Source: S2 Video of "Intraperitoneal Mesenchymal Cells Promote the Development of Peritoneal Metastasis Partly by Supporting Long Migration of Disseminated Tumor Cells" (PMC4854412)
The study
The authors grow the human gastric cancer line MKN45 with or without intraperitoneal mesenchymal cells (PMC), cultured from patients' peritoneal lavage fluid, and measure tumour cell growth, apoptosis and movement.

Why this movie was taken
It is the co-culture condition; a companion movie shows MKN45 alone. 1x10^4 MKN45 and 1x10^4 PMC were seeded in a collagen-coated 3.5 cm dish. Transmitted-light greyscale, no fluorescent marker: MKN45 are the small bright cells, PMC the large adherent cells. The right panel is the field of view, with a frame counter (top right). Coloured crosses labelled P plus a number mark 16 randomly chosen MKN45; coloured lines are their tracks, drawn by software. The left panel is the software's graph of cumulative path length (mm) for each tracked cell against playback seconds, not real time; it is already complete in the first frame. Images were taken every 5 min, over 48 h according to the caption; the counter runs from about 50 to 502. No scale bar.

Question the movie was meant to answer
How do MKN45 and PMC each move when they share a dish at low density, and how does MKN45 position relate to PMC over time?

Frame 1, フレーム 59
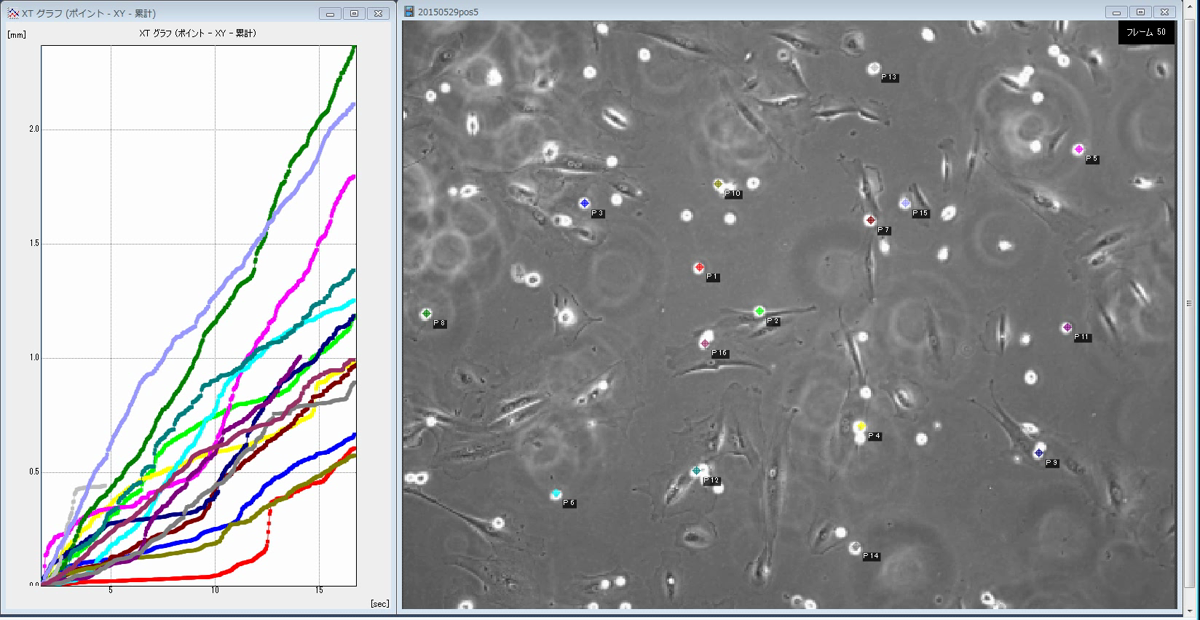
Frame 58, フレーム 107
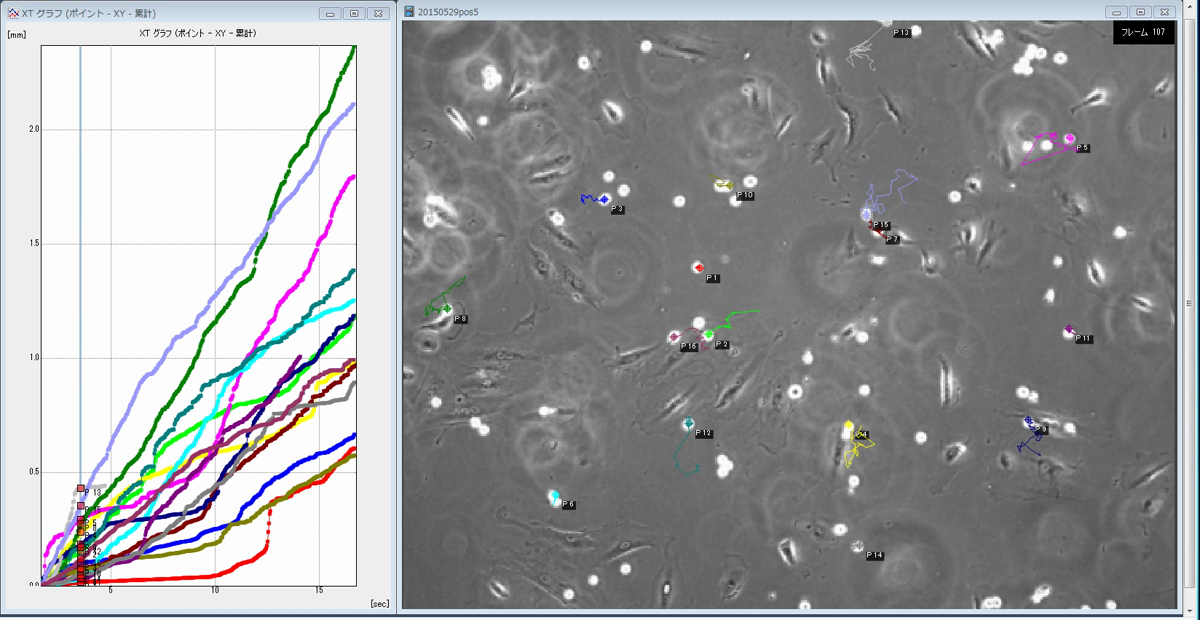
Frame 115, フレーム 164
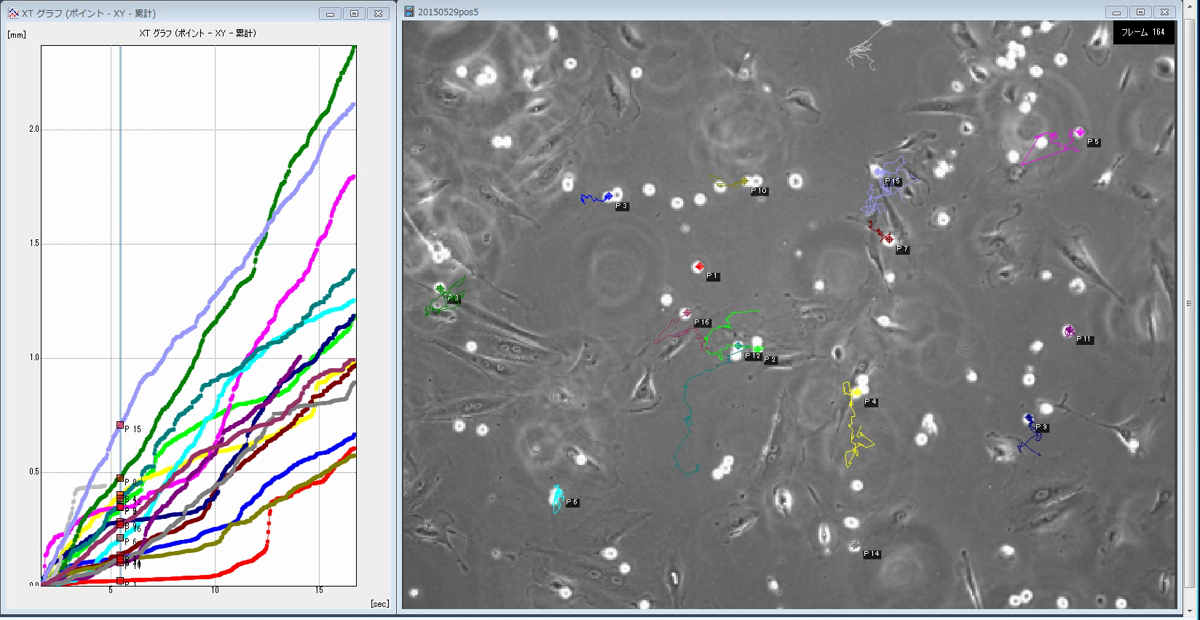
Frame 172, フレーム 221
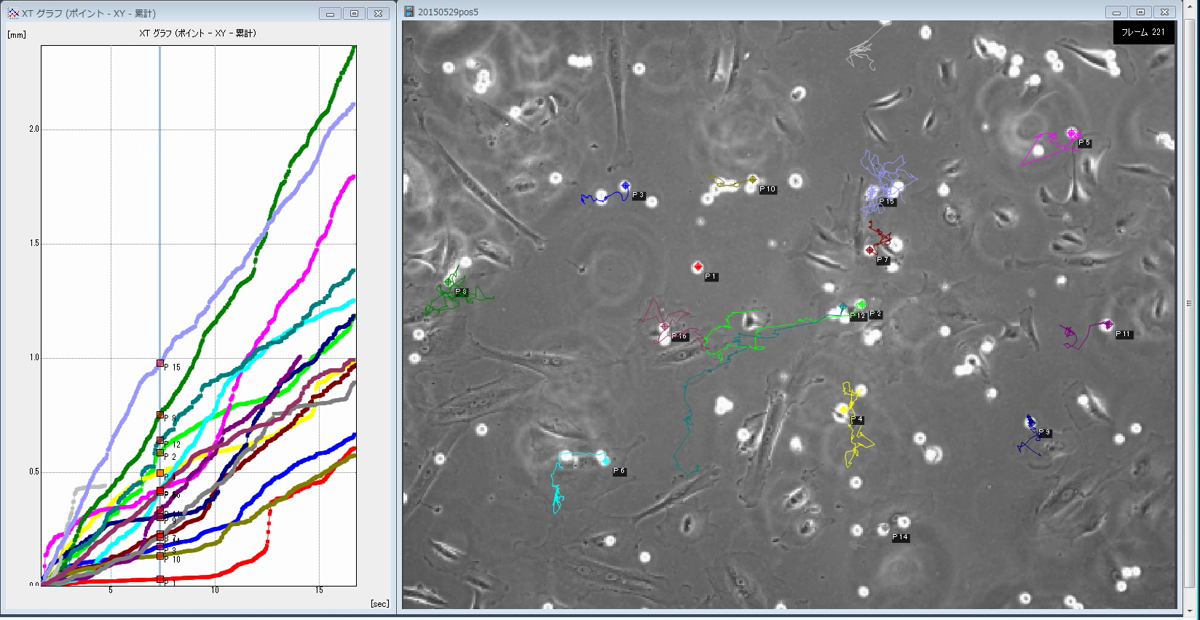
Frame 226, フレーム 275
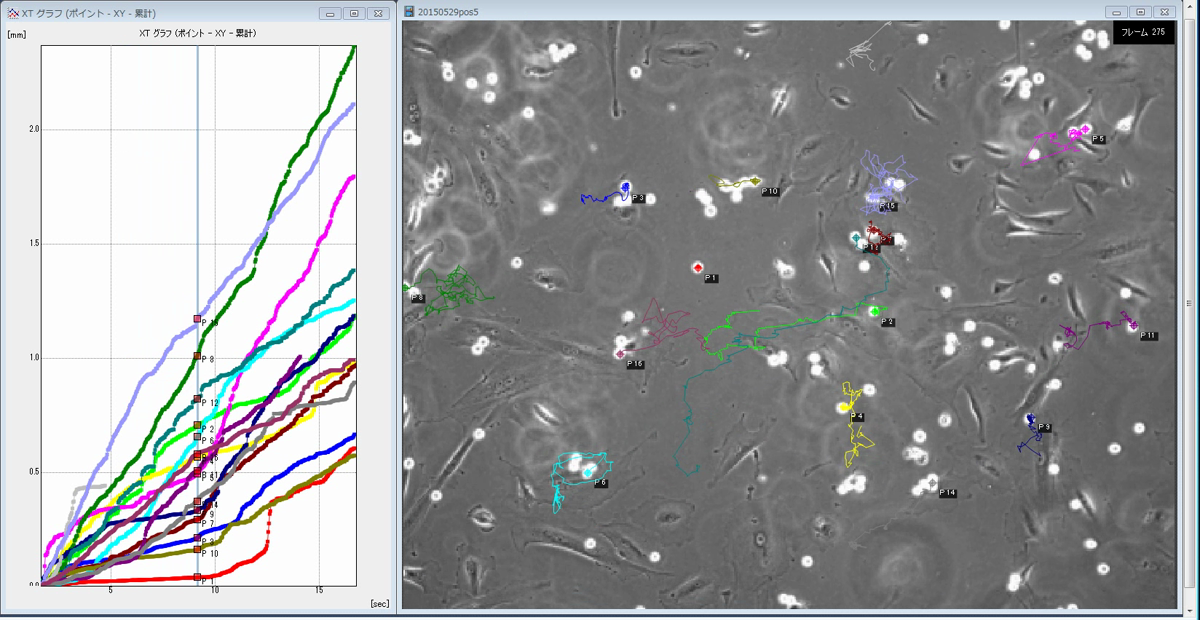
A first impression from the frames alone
Fast but confined shuttling at a nearly constant path rate. P8 and P15 each accumulate more than 2 mm of path while their tracks fill small, dense patches. Their graph curves are close to straight for about 37 h, so the rate is sustained. P1 accumulated almost no path during its first ~20 h, so tracking jitter is too small to explain this. Riding on one small PMC after another is my inference. P15's mark may at times sit on a PMC, because the marked cell was ruffled and elongated around frames 369-383. If real, PMC agitate tumour cells locally instead of dispersing them, and path length alone would be misread as invasion.

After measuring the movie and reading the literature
Two cancer cells shuttle far but stay local
Two of 13 readable marked cells in the mixed dish covered more than 2 mm of path in about 37 hours yet ended less than 0.1 mm from where they started; one was seen being carried by mesenchymal cells in one close-up episode, while the other looks like a ruffled cell crawling by itself.

What speaks against a strong claim comes first. No label separates the cell types, so whether these cells' steps follow a PMC could not be tested directly. Two substitutes failed: step size barely follows nearby PMC texture, and the co-shift of surrounding texture is no higher than in the PMC-free dish (69% vs 78% of steps). Confinement is also commoner without PMC: exponents below 0.70 in 7 of 11 marks, against 4 of 13 with PMC.

What is seen: 2 of 13 readable marks, P8 and P15, cover 2.4 and 2.1 mm of path in about 37 h but end 94 and 53 um from their start; 0 of 11 marks in the PMC-free film do this. A nearly still mark, P1, rules out jitter as the main cause.

Three parts of the first reading fail. The rate is sustained, not constant: P8 speeds up from 52 to 77 um/h, P15 slows from 73 to 40-48 um/h. The broad PMC beside P8 is a fixed out-of-focus ring, and such rings are in the PMC-free dish too. P15 is nearly diffusive late in the film, so its confinement is not a fixed cage. P8's plateau (26 um at 1 h, 32 um at 6 h before frame 160) is firmer, but it is at the picture edge in 21% of frames and its identity is unsafe once it clusters.

The two cells look different. P8 is smooth and often attached to spindle PMC; in one closely viewed episode it and a second cell go up with a PMC and come back with an elongated one (frames 306-328). P15 is ruffled, and moves at 240-270 with no evident PMC while a smooth pair beside it stays almost still. Carriage of P8 is seen at times, but not shown to make most of its path; P15's type and motor are untested.

The wider claim, that PMC agitate cells instead of dispersing them, is contradicted in these two fields: 8 of 13 co-culture marks end more than 100 um away, against 1 of 11 without PMC, and mean net displacement is 119 against 41 um.

The source already reports random PMC migration and piggy-back carriage (Figs 4 and 5). Reversal on fibroblasts and separating path from net distance are known. Its ten-fold figure is about two-fold here, one field each. What is left is one cell's plateau: low interest.

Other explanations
Tracking jitter as main cause: rejected, 0.03 (still P1). Identity swaps: jumps over 15 px are 6-7% of path, but small swaps in P8 after frame 166 are possible; main cause 0.1, contributor 0.5. P15 is not MKN45 (small PMC or other mis-picked cell): ruffled and independent for, compact and bright in frames 1-20 against; 0.5. P15 is MKN45 activated by PMC contact: MKN-45 spread on fibroblasts in PMC6342997, but contact is not evident at 240-270; 0.3. Intrinsic MKN45 motility: S1 P3 shows it exists, but steps over 4 px are about 1% of isolated links in S1 against 9-17% in co-culture; full explanation 0.1. Broad PMC as a cage: rejected. Edge truncation making P8 look confined: contributor 0.25. Chance single-track MSD scatter for P15: not excluded, 0.3 (no null was run).

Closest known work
Nearest: PMC4854412 (source, opened): piggy-back carriage of MKN45 by randomly moving PMC; differs in not separating path from displacement. PMC6342997 (opened at passages): cancer cells run along fibroblast protrusions and sometimes reverse; MKN-45 bind and spread on fibroblasts; there the cancer cells crawl actively, in 3D. PMC3519494 (opened at passages): separates accumulated from Euclidean distance in tumour-fibroblast co-culture; CAFs raise directness, the opposite direction. PMC3897715 (search opening only): earlier paper on related peritoneal cells. Left as new: only that one carried cell (P8) shows a plateau despite the second-order fact of high path. Six searches found no report of that.

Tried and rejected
PMC texture against step size: no useful relation, and large steps rarer at highest texture (first attempt, a check, returned nothing). Texture co-shift: not above the PMC-free control (78% there vs 69%); with the stricter mask 53% (n 1147) vs 40% (n 15), too few to use (first attempt, a check, returned nothing). Broad PMC as cage: rejected. Jitter: rejected. P15 graph straightness (R2 0.971) not used because of a colour-match outlier. P12 lost at frame 163, P13-P14 not tracked; S1 P14 not tracked, S1 P6, P11 and P15 only partly. No simulated null for single-track MSD.

